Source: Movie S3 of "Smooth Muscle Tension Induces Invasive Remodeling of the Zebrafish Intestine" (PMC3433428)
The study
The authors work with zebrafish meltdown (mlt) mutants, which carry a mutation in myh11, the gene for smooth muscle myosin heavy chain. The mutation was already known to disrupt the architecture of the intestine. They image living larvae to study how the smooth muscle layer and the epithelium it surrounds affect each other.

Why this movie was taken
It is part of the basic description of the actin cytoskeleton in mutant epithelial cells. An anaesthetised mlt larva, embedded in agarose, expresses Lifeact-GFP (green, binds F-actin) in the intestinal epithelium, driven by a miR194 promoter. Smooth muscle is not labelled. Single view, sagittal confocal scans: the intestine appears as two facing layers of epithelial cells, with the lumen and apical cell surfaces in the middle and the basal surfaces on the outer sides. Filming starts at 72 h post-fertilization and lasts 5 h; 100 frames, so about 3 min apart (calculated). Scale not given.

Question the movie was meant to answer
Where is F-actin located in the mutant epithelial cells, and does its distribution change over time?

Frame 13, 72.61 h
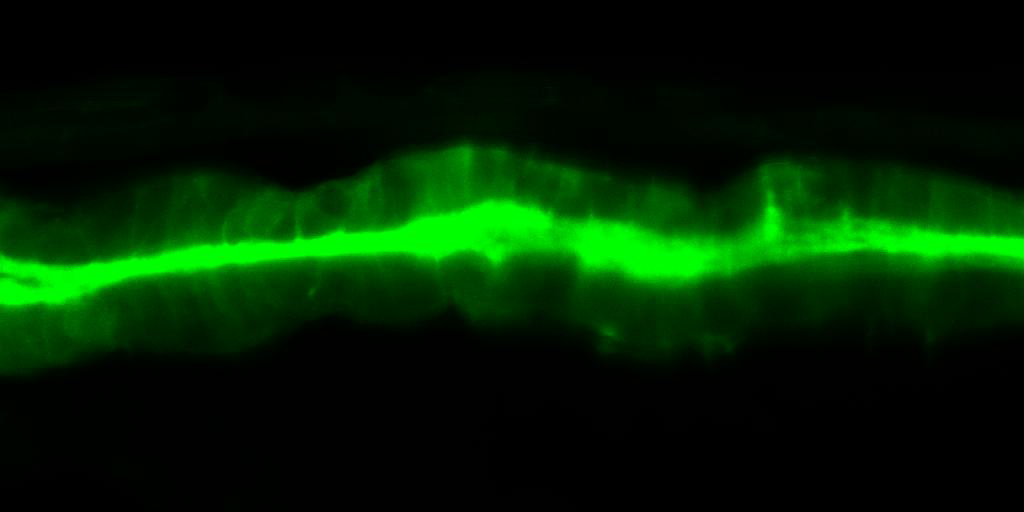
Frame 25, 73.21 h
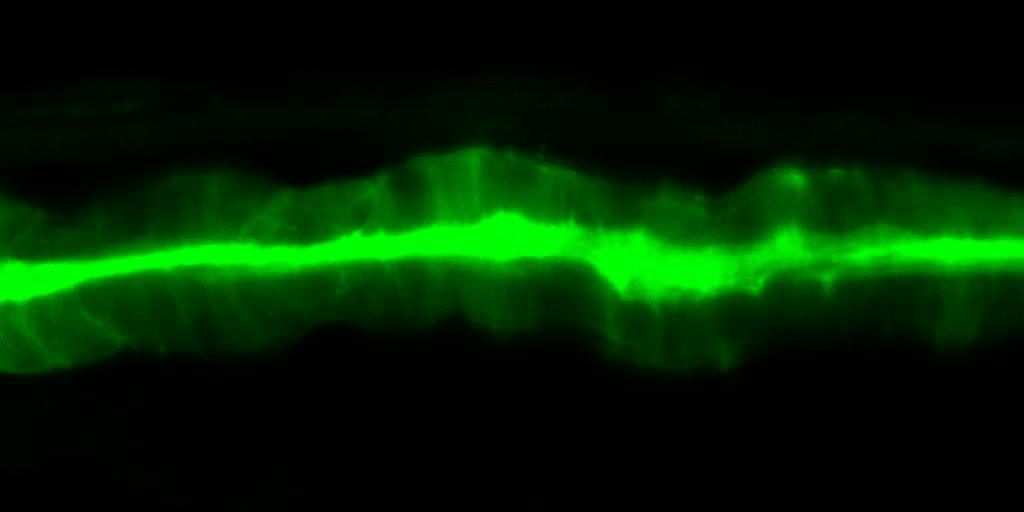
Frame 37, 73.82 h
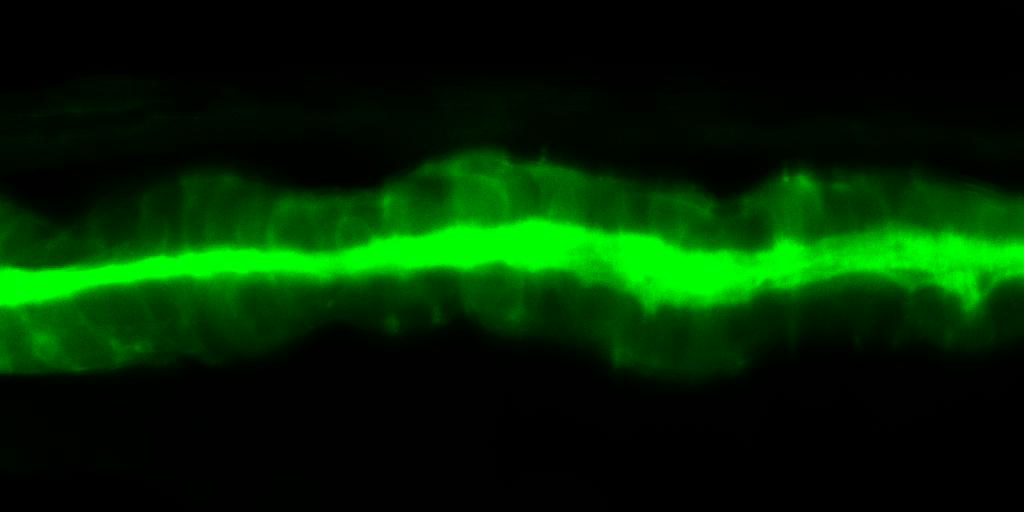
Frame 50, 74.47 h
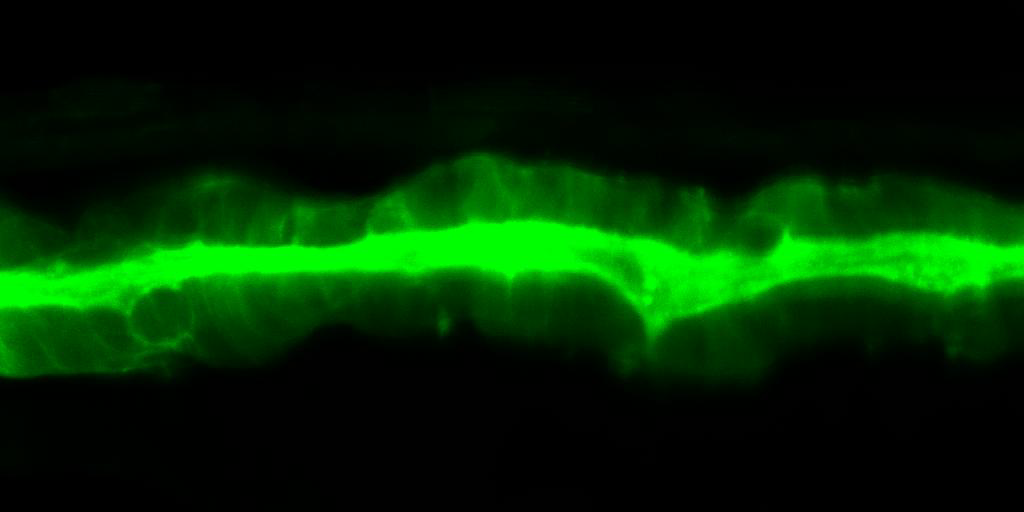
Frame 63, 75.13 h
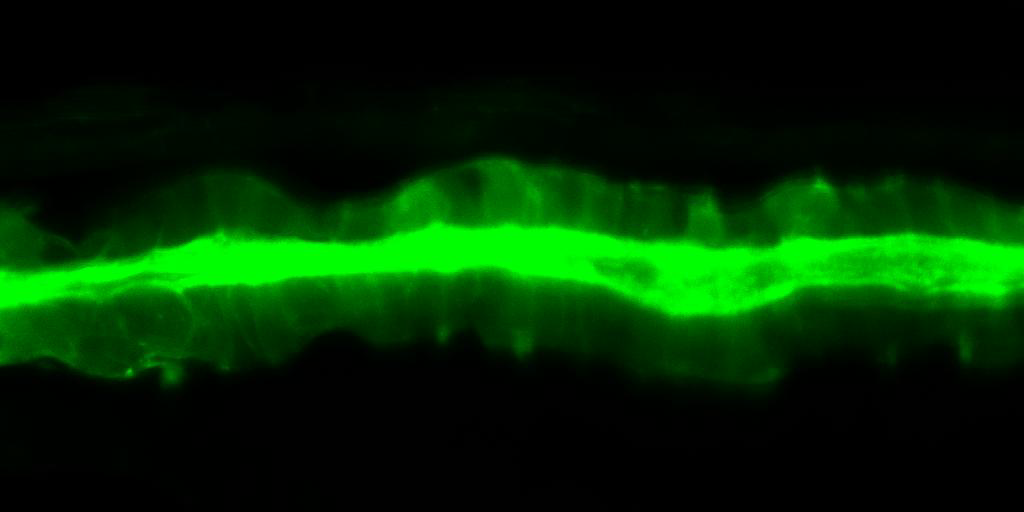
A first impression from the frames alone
Basal F-actin foci start hours before the muscle contraction reported in companion larvae. Seen: short basal streaks are present by 72.51 h, a durable focus sits on the candidate bulge by about 73 h, several sites carry foci by 73.82 h, and a row of puncta is present by 75.79 h. The notes say companion mlt recordings show no contraction at 72 h and tonic contraction by 76 h. Inference: if this larva follows that timetable, epithelial cells redeploy actin basally before overt contraction. The trigger could be resting muscle tension, a loosened matrix or a muscle-derived signal. A later contraction could then amplify an existing state, as in a feed-forward loop. The staggered onset also argues against one gut-wide switch.

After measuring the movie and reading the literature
Basal actin spots already present at 72 hours
In one larva of a gut-muscle mutant, actin spots are already forming on the outer side of the gut lining at about 72 hours, before the age at which obvious muscle contraction is reported, but the source paper already says this, and whether the muscle beside the spots was still idle could not be tested.

The test that matters could not be run: muscle is not labelled in this movie, and no movie opened shows actin and muscle together. So whether the spots come before all muscle shortening is open.

In the mlt mutant, badly regulated smooth muscle myosin leads gut epithelium to push actin-rich protrusions out of its basal side. What is seen is that such foci start early in the one larva filmed from 72 h. On the ventral margin, a focus and short streaks are visible by frames 2-4 and another focus by frames 7-9. Of six securely tracked ventral sites, two pass a contrast threshold before 73 h and four last more than an hour; two fade. Detections rise from 0.6 to 15.8 per frame; wild type, filmed from 74 h, stays at or below 1.2, though at a loose threshold it is not empty. The early dorsal focus on the bulge is visible by eye but was not picked up reliably. A second mutant, filmed from 74 h, has foci at its first frame.

Not every early mark is a clean protrusion. Two of four early sites are bright at or beyond the margin and not deeper; one is a broad patch, one gave no result, and one streak looks like a side wall in its first two frames. Brightening, saturation and dim frames do not explain separate, staggered spots.

Several measurements go against 'before contraction'. The gut is already wavy at frame 1, rougher ventrally than wild type. In the 72 h mutant muscle movie the muscle indents the epithelium from the start, and before an abrupt jump at frame 28 the muscle layers draw closer in 8 of 10 columns, against none in wild type. Some columns recover afterwards, it is one larva, and plane drift could contribute. In the present movie the gut narrows near two of eight foci before they brighten, but those two measurements are unreliable.

The source paper already makes the main claim: invasion at 72 h without detected contraction, resting tone as proposed trigger, and a feed-forward loop. A 2016 follow-up reports protrusions hours before invasion. Fig 1 and several others were not opened. What is left is minor: weak basal foci within the first minutes, where the caption says actin is only apical, and a doubt about how still the 72 h muscle is. Trigger and amplification are untested here. Filming both reporters in one mutant from about 68 h would decide.

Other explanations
1. Slow muscle shortening is already under way at 72 h, so foci do not precede it (about 45%). For: in S10 (72 h mlt, one larva), before the jump at frame 28, muscle-to-muscle distance falls by 5-11 px (about 5-12%) in 8 of 10 columns and rises by 1-2 px in 2; over the same early bins, WT S9 falls by more than 1 px in 0 of 10. By the end x=390 is 103 to 74 and x=340 is 89 to 74 (low 67), while x=140 widens 102 to 123. Against: three columns (x=40, 240, 490) recover after the jump; the jump is a plane or stage shift; centroids can move if the plane drifts; frame interval unknown; authors detected none in 6 larvae and Fig 6G,H brackets look alike at 0 and 60 min.
2. Side walls tilting through the plane: about 15% for the early set. Fits D in frames 1-2, not excluded for A and B; C and later D argue against it.
3. Brightening or focus change: about 10% for the later rise; ratio contrast and local, separate births argue against, but weak early counts depend on threshold.
4. Loosened matrix or muscle-derived signal: not tested in this movie. The paper's Sma knockdown rescue shows need for muscle actin, not which signal.

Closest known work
PMC3433428 (opened): same movie, same order by stage, same resting-tone and feed-forward explanation. PMC4892660 (opened, passages): invadopodia-like protrusions several hours before invasion in mlt/S237Y as in mlt, attributed to slow tonic contraction; not timed against muscle shortening in the passages read. PMC4713207 (not opened): C. elegans anchor cell invadopodia, another system. Left as new: only a finer time for the first weak foci in one larva (within frames 2-4, where the caption says apical only) and an unproven doubt about stillness in S10.

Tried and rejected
First detector, with a relative edge threshold, failed on the ventral edge and gave false WT peaks; replaced. The dorsal edge is wrong at about x=400-530 in S3. Local gut diameter around the 8 sites: A, B, D and G widen, C is flat; H narrows (180 to 153 px, frames 41-70) and F narrows (251 to 209, frames 21-60) before their strong foci, which goes against 'before contraction'; E and F lie in the bad dorsal-edge stretch and H's track wanders, so neither side can be relied on. S8 muscle distances were unusable because the gut leaves the fixed windows. Cross-correlation of foci with muscle could not be run.

